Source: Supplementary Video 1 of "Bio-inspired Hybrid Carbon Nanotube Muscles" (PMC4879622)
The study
The authors grow C2C12 mouse skeletal muscle cells on sheets of multi-walled carbon nanotubes coated with the polymer PEDOT, let them differentiate into myotubes for 7 days, and test the cell-covered sheet as an electrically driven actuator.

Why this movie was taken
It records a single myotube on the sheet during electric field stimulation at 1 Hz (10 ms pulses, 60–80 V) in culture medium. There is no fluorescent marker. The movie opens with a title card, then shows a screen recording of a video edge-detection system (IonOptix, sampling at 250 Hz). The inset at lower right holds the live bright-field image, with an image line profile below it; red and green mark the parts of the profile for the left and right sides of the myotube. The two large stacked panels show running traces, apparently one for each tracked point; which trace belongs to which side is not stated. No scale bar or readable clock is given.

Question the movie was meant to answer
Does a single myotube on this sheet move when stimulated, with what time course, and how do the two tracked points compare?

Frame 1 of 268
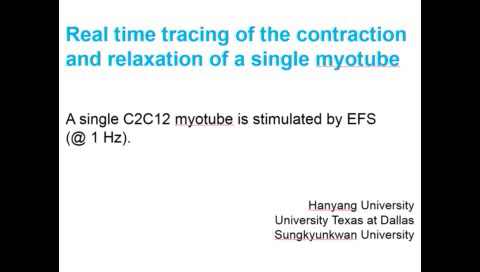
The system is a single C2C12 myotube, a multinucleate muscle fibre precursor formed when mouse myoblasts stop dividing and fuse, here after 7 days of differentiation on a PEDOT-coated carbon nanotube sheet. In a mature enough myotube, actin and myosin are assembled into sarcomeres, and the membrane carries voltage-gated channels coupled to calcium stores in the sarcoplasmic reticulum. From other work on skeletal muscle, a brief field pulse depolarises the membrane, voltage sensors open ryanodine receptors, and released calcium binds troponin so that myosin can pull on actin. Relaxation follows as SERCA pumps return calcium to the store and elastic structures, probably including the adhesions to the sheet, restore length.

The experiment asks whether this whole chain works on the nanotube substrate: 10 ms pulses at 1 Hz should leave time for separate twitches, if calcium clearance is fast enough, and tracking two sides of the cell tests whether they move alike. Movement locked to the pulses would support excitation-contraction coupling, though passive movement of the sheet would have to be excluded.

The myotube's state cannot yet be judged, because this frame is only a title card announcing contraction and relaxation under 1 Hz stimulation; no cell or trace is shown.

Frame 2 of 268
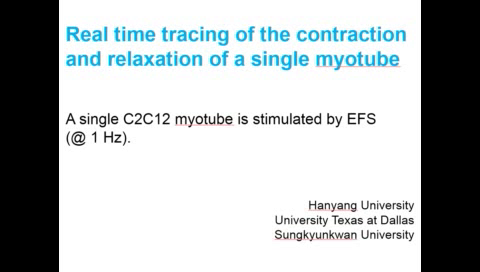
The myotube is still out of view: the title card persists unchanged, so this interval says nothing about whether the cell is resting, twitching or responding to the pulses. The coupling from membrane depolarisation to calcium release and sarcomere shortening therefore remains an expectation from other skeletal muscle work, not something this movie has yet shown. The first real evidence will have to come from the live image and the two edge traces.

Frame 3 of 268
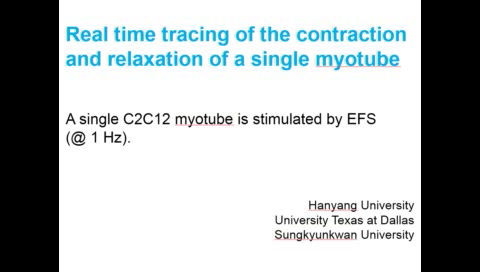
The myotube has still not been shown: the same title card fills the frame, so this interval adds nothing about whether the cell contracts, how fast it relaxes, or whether its two tracked sides move together. The card's wording, "contraction and relaxation", is the authors' interpretation and not yet evidence; it will need support from edge movements that recur about once per second with the pulses and return to baseline between them.

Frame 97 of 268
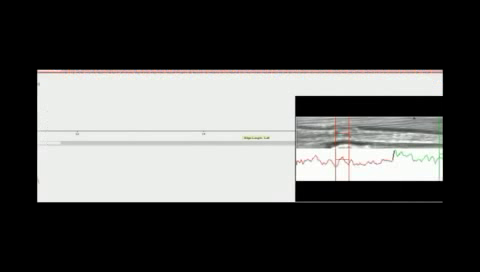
The myotube is now in view, and it is a long, slender cell lying parallel to the fine lines around it, which are probably the aligned nanotube sheet. In other work, myoblasts on grooved or fibrous substrates orient by contact guidance and fuse end to end, so this alignment would place the contractile filaments mostly along the sheet's axis. The bright, bulging contour near the left tracked region may be a thicker part of the cell, perhaps around nuclei, but bright-field contrast cannot settle that. Sarcomere striations are not resolved.

The two tracked regions lie apart along the cell's length, so the recording should mainly report lengthwise movement of each part, not thickening. Both running panels are still almost empty, with at most a tiny mark at their starting edge, and a single live image cannot show motion. Whether the myotube twitches with the pulses, and whether both parts respond alike, therefore remains open.

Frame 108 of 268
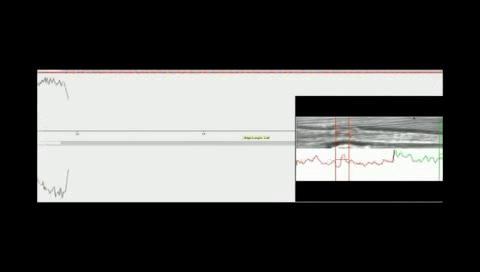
The myotube now makes its first visible movement, probably the start of a twitch. After a noisy, fairly steady stretch, both traces swing away abruptly, far beyond their baseline jitter, the upper falling while the lower rises. In the live profile the two tracked sides move toward each other: the left one shifts inward, and the right-hand one shifts less, but the opposite way. A sudden onset after rest is what calcium release and myosin pulling on actin would give; slow cell migration or drift would not.

Converging motion fits shortening of the stretch of cell between the two sides. Bulk displacement of the sheet by the field would carry both the same way, so it cannot explain this, although local buckling or squeezing of the sheet could. The mirror-image traces probably therefore report two real edges. A barely legible label above the lower panel seems to read "Edge-Length: Left", and a left edge moving inward would rise as the lower trace does, which would make the upper trace the right side. Neither return to baseline nor timing against a pulse is visible yet.

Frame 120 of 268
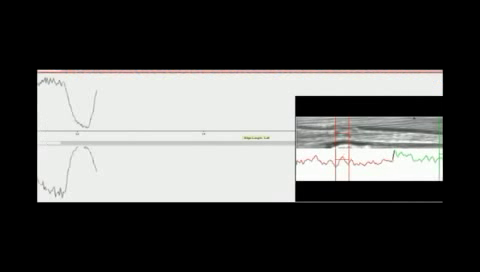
The myotube has finished its stroke, held it briefly and is now returning, so the movement looks like a reversible twitch rather than creep or detachment. The upper trace falls fast, slows to a shallow trough, then turns sharply and recovers most of its excursion. The lower trace peaks beyond its panel, leaving a gap, and has come back only about halfway. If the first swing is shortening, it probably slows as myosin's pull comes to balance elastic resistance from the cell and its adhesions. The return would then follow calcium uptake by SERCA, with stored elastic strain re-extending the myotube. The upper trace's return is at least as steep as its onset, which suggests strong recoil.

The near mirror image breaks down here: the lower trace turns back sooner and more gently. The cell itself shows the same difference. The left side starts to ease while the right still holds its inward position; the right then snaps back within a few frames, while the left trails. This supports reading the lower trace as the left side and the upper as the right, and suggests that the two parts relax differently, perhaps through local differences in adhesion, stiffness or calcium removal. Repetition at the pulse rate is still untested.

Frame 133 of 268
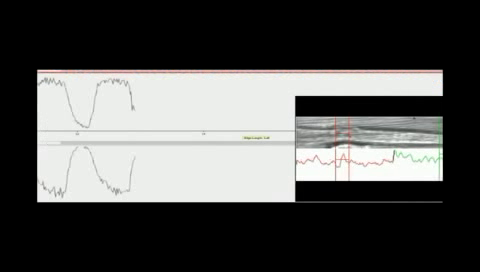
The myotube has relaxed completely and begun a second stroke, so this is a repeating contraction cycle. Both traces regain their earlier baselines and then swing abruptly the same way as before, while in the live profile the two sides move toward each other again, the left further than the right. Because the baseline is recovered first, the twitches stay separate: calcium is probably cleared, and cross-bridges released, before the next activation.

The two traces relax differently. The upper snaps back and then rests, whereas the lower drops quickly, then creeps down through a noisy tail and settles only shortly before the next onset. The left side of the cell also creeps the last part of its way back after the right has stopped, so slower calcium removal or viscous drag from local adhesions could explain this. Edge-tracking error adds to the noise: the second upper fall already shows a brief jitter.

Onsets are about half an axis division apart, which would fit 1 Hz if divisions are 2 s, but the labels are illegible. No pulse marker is shown, so neither spontaneous beating nor field-driven squeezing of the sheet is excluded.

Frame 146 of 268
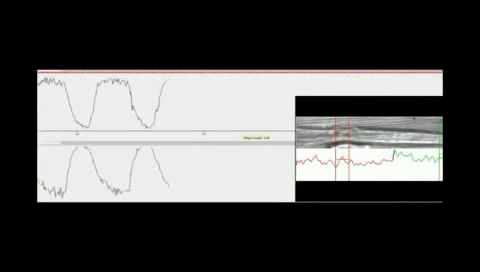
The myotube completes its second twitch and returns almost to rest, repeating the first stroke closely. The upper trace reaches the same trough and regains its baseline, while the profile peak in the left tracked region subsides. Equal excursions suggest similar calcium release and load in both twitches, without obvious fatigue or slipping adhesions; the lower trace again clips, so its peaks cannot be compared.

If onsets are one second apart, the upper trace moves away for roughly 0.35 s before recoiling, far longer than a 10 ms pulse. That fits a calcium signal that outlasts the stimulus and keeps cross-bridges cycling. It weakens, but does not exclude, direct deformation of the sheet by the field, since a soft sheet could also lag.

This time the upper recovery is kinked and slightly slower, but the order of relaxation is kept. When the upper trace is nine-tenths recovered, the lower still has about a third of its visible excursion left, as after the first twitch, and the left side of the cell is again the last to settle. A difference that recurs on the same side fits a local property of the cell or its adhesions better than random tracking error, although the tail is shorter than before.

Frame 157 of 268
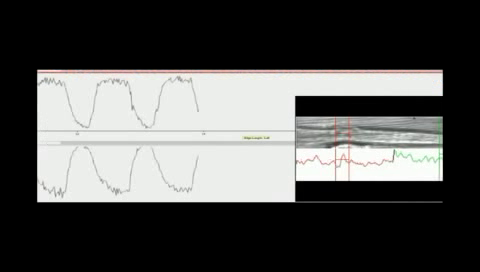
The myotube completes its rest and starts a third stroke, and the rhythm now looks externally paced. The three onsets are evenly spaced, each half an axis division after the last, as a 1 Hz pulse would impose. Spontaneous beating in cultured myotubes is often less regular, so it becomes less likely, and in other C2C12 cultures contractions follow 1 Hz pulses one for one (PMC3534077). Field-driven squeezing of the sheet would keep the same rhythm, however, and stays open.

Both traces leave baseline together, and in the live profile both sides move inward again. Near-simultaneous onset fits an action potential or the field itself activating the whole cell almost at once. The upper fall is so far smooth, like the first, so the jitter in the second was probably a tracking fault.

The lower trace again settled later than the upper, which keeps slower local relaxation on the left side likely. Its flat rest before this onset suggests little tension carries over.

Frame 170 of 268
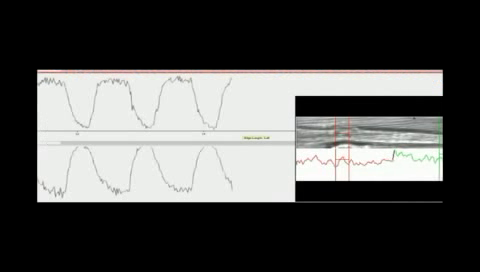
The myotube completes its third twitch and recoils, with no sign that repeated activation weakens it. The upper trace reaches about the same trough as before and regains its resting level, while the profile peak in the left tracked region subsides. A matching excursion suggests that calcium stores refill between pulses and that the load from cell and adhesions is unchanged.

The late part of the return is what varies. The upper trace turns back as long after onset as before, but its recovery bends near the end and takes slightly longer than in the first twitch. The lower, clipped again, still has more than a quarter of its visible excursion left when the upper is nine-tenths recovered, and then catches up quickly. The left side of the cell again trails the right, so its slower relaxation persists, while the length of the tail differs between twitches.

The lower half of the third upper fall bends and steps, so edge-tracking irregularity probably recurs. The inward movement of both sides favours active shortening, but nothing here excludes squeezing of the sheet by the field.

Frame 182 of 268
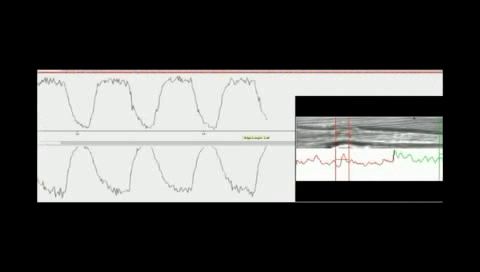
The myotube finishes relaxing, rests, and starts a fourth stroke on the same schedule, so each activation still evokes a response. The new onset again comes half an axis division after the last, and both traces leave baseline together. The upper one falls about as far in the same time as in earlier strokes, so shortening speed appears preserved, suggesting that calcium release and cross-bridge cycling are not yet declining. Both sides of the live profile move inward just before the drawn traces turn, probably a display lag, not local early contraction.

The upper trace flattens before this onset, but the lower keeps creeping down until it. A slow tail in the lower signal therefore recurs, which would fit viscoelastic recoil of the cell, its adhesions or the sheet, or residual tension from slow calcium removal, though tracking drift remains possible. The regular response alone still does not exclude field-driven squeezing of the sheet.

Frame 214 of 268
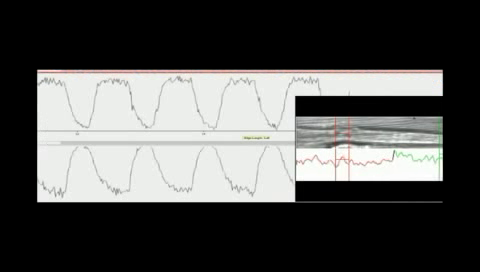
The myotube completes its fourth twitch, rests and goes through most of a fifth, with the contraction cycle still repeating on schedule. The fourth trough matches earlier ones and the upper trace returns to its usual plateau, so four twitches show no measurable loss of excursion. Calcium reuptake probably keeps pace with release, and the cell's grip on the sheet seems to hold.

The fifth onset (frame 202) again falls half an axis division after the last. The inset then hides its trough, but both sides of the live profile move inward about as far as before. The upper trace re-emerges with roughly a third of its excursion left, at the same delay after onset at which the fourth twitch had that much left. The main phase of activation and recoil is therefore preserved, though its end is not yet shown.

After the fourth twitch, the lower trace is still slightly above rest when the upper has flattened, supporting slower relaxation on that side; its tail is then hidden. In the fifth, the right side of the cell is already back when the left is still returning. Field-driven squeezing of the sheet remains unexcluded.

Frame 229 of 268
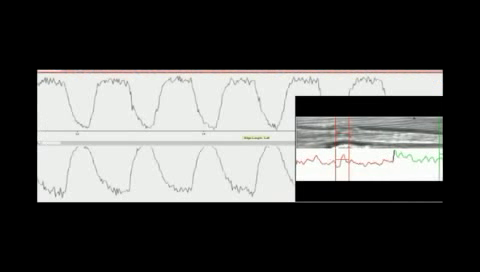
The myotube finishes relaxing from its fifth twitch, rests briefly and begins a sixth stroke, so it still responds on every cycle. The new onset again comes half an axis division after the last. The left profile shifts inward and sharpens, and the right-hand profile follows in the opposite direction, less far and slightly later. The two sides of the cell are therefore still drawing together as before.

The fifth recoil starts on time but ends slowly: having re-emerged with roughly a third of its usual excursion left to recover, the upper trace climbs in steps to the usual plateau. Slow detachment of the last cross-bridges, residual calcium or viscous drag from adhesions could prolong the end, as could edge-tracking steps; one slow tail is not evidence of fatigue. Full recovery of the plateau argues against accumulating tension. The inset hides the trough and the lower trace, so trace amplitude and the two-sided comparison of the traces cannot be judged.

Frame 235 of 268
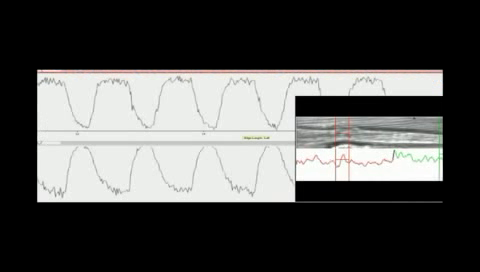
The myotube completes its sixth shortening, holds it for a few frames and begins to let go. The left tracked region moves a little further inward and stays at its furthest position, while the right-hand profile also reaches its full inward shift. In the last frame the left side has started back, but the right has not. The late stroke and brief hold would be expected if calcium stays high enough for cross-bridges to balance the elastic load, and if myosin can still shorten the cell slightly before that balance is reached.

The left side thus leads the recoil again, as in the first twitch. Onsets come about 24 frames apart, so this turn falls about 0.4 of a cycle after the sixth onset, matching earlier strokes. Activation is therefore not prolonged, even though the fifth relaxation ended slowly. The sixth trough and the lower trace are hidden behind the inset, so only the live profile reports this phase, and field-driven squeezing of the sheet is not excluded.

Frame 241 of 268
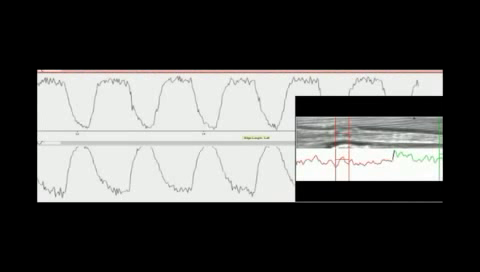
The myotube now relaxes from its sixth twitch. In the live profile the right side snaps back to its resting position, while the left returns most of the way and is still slightly displaced. The upper trace re-emerges from behind the inset, rises steeply, then slows with a brief upward flick at the lower edge of its usual resting range.

The return reappears about as long after onset as in earlier twitches, roughly 0.45 s if cycles last one second, with about a third of its excursion left. The main recoil is therefore preserved, so SERCA clearance, cross-bridge release and elastic recoil probably remain intact. Its final approach has not settled yet, so whether this twitch shares the fifth's slow end is still open. The trough and the lower trace are hidden, so trace amplitude and the two-sided comparison of the traces are unknown, and a sheet squeezed by the field remains possible.

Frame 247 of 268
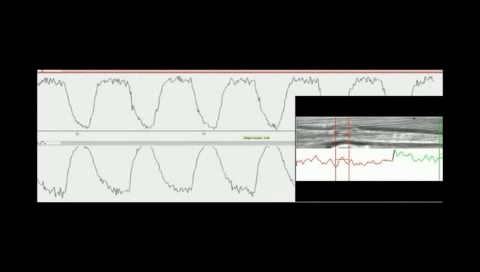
The myotube completes its sixth recoil and rests, but the last part of its relaxation is slow. After the steep rise, the upper trace stalls just below its usual range, then steps up and settles. The right side of the cell is already still, while the left creeps back over the last small part of its movement.

Full recovery takes roughly 0.65–0.7 s after onset if cycles last one second, against about 0.5 s in the first twitch. Later returns generally end later than the first, so slight progressive slowing is possible. In other skeletal muscle, relaxation can lengthen with repeated activity as SERCA clears calcium more slowly. Viscous adhesions or tracking noise could produce the same small tail over so few cycles. The plateau still recovers, so no lasting tension is evident. The next stroke is not yet due, and field-driven squeezing of the sheet remains unexcluded.

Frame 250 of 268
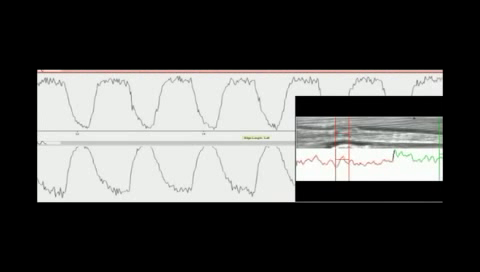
The myotube rests briefly with its sixth recoil complete, then begins a seventh stroke in the last frame. The upper trace holds its usual plateau with only baseline jitter up to the end of the panel, so the late steps in that recoil ended in a stable resting position, without further creep. Whatever slowed the end of relaxation, whether residual calcium, viscous adhesions or tracking error, cleared before the next activation and left no lasting shortening on this signal.

The live profile then shows the left tracked region starting inward, with its peak sharpening, while the right side has not visibly moved. On the established spacing a seventh onset is due just here, and the traces miss it because they have reached the panel's edge. The cell is thus still between regular strokes and moves on time, as expected if each pulse triggers one contraction, though a sheet squeezed by the field would do the same. The lower trace is hidden, so its slower tail cannot be checked for this twitch.

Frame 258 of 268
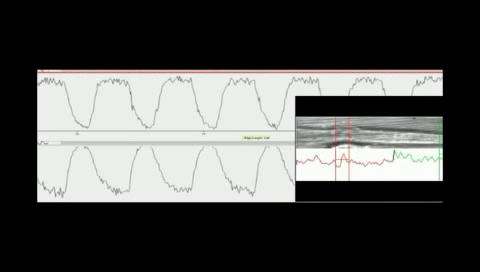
The myotube carries its seventh stroke to full shortening, so it is still responding on every cycle. In the left tracked region the profile trough deepens and broadens and the neighbouring peak sharpens, and the right-hand profile shifts the opposite way, so the two sides again draw together. Most of this change comes early in the interval, and the new shape then holds with little further movement. A fast change followed by a hold repeats the earlier strokes: myosin probably shortens the cell quickly until elastic load from the cell, its adhesions and the sheet balances it, while calcium stays high enough to keep cross-bridges attached.

The slow end of the sixth relaxation therefore did not prevent the next activation, and both sides move about as far as in the first twitch. The traces have reached the panel's edge, so this stroke is recorded only in the live profile. The right tracked window is mostly cropped from the inset, but the profile beside it shows the inward shift clearly enough to support two-sided shortening. Field-driven squeezing of the sheet remains unexcluded.

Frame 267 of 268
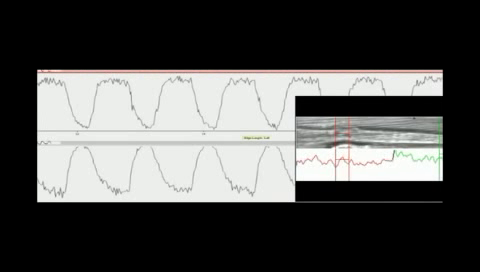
The myotube relaxes from its seventh twitch and comes back close to rest, so every onset seen in this movie is followed by recovery. The left side starts to ease first while the right still holds its inward shift. The right then returns within a couple of frames, and the left follows with a slower last part. This hold followed by quick recoil is what falling calcium, cross-bridge release and elastic re-extension would give.

Most of the return is over within about half a cycle of onset, as in earlier twitches, so its bulk is not clearly slowing. The left side's late creep recurs, but no readable trace covers this stroke, so the small late tail of the upper trace cannot be checked.

Seven evenly spaced, reversible strokes, each drawing the two sides of the cell together, support paced contraction of this myotube. Movement of the sheet as a whole would not give this convergence. Without a pulse marker, or a control with contraction blocked, squeezing of the sheet by the field remains unexcluded.

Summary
In a myotube, depolarisation should release stored calcium, which lets myosin shorten the cell. Calcium uptake and elastic recoil then restore its length. Only movement was recorded here, so these molecular steps come from other muscle work; in other C2C12 cultures, calcium rises and contractions follow 1 Hz pulses (PMC3534077).

After the title card, the myotube is in view by frame 97, lying along the aligned sheet, and is at rest until its first stroke (frame 108). Seven strokes follow, about 24 frames apart, with onsets near frames 108, 130, 154, 178, 202, 225 and 250. In each, the left and right sides of the live profile move toward each other, by roughly 3% of the distance between them, and then return. Taking one cycle as 1 s (axis labels are illegible), the upper trace moves away for about 0.35–0.4 s and regains baseline at roughly 0.5–0.7 s. The lower trace moves oppositely, rises faster and settles later. Four visible upper troughs agree within about 2%, and later strokes move the profile about as far, showing no clear fatigue. The seventh stroke, seen only in the live profile, has nearly recovered by frame 267.

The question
Largely answered. The myotube shortens reversibly and regularly, with a time course compatible with 1 Hz pacing (frames 108–267); frames 120 and 170 show stroke and recovery most clearly. The two tracked sides start almost together and move in opposite directions, inward. The upper trace leaves more gradually and returns abruptly, whereas the lower leaves abruptly and returns gradually. The live profile shows the same contrast between right and left sides, so the lower trace is probably the left edge, as its faint label suggests, and the upper the right.

Lower peaks are clipped, and the inset hides later troughs, so trace amplitudes cannot be compared. Convergence argues against bulk movement of the sheet, but without a pulse marker, contraction blocker or cell-free sheet, field-driven squeezing of the sheet is not excluded.

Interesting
1. The two sides have opposite time asymmetry (frames 108–267): the left eases first but settles last, while the right holds and then snaps back. Regions of the myotube may differ in force, adhesion or stiffness. The difference is clear in traces and live profile; its cause is uncertain. Track several points unclipped, with calcium imaging and adhesion labelling.

2. The upper excursion lasts far longer than a 10 ms pulse, and longer than typical fast adult muscle twitches. Immature calcium handling, slow myosin isoforms or a compliant load could explain this. Confidence is moderate, as timing assumes 1 Hz. Image calcium alongside movement, vary pulse width, and compare blebbistatin-treated myotubes and bare sheets.

3. Late upper recoil varies and often ends later than in the first twitch (third, fifth and sixth strokes), while the plateau recovers and visible troughs stay similar. Relaxation might slow before shortening weakens, through slower SERCA uptake or viscous adhesions. Confidence is low: there are few cycles, and tracking is noisy. Record hundreds of twitches at several rates, with partial SERCA inhibition.

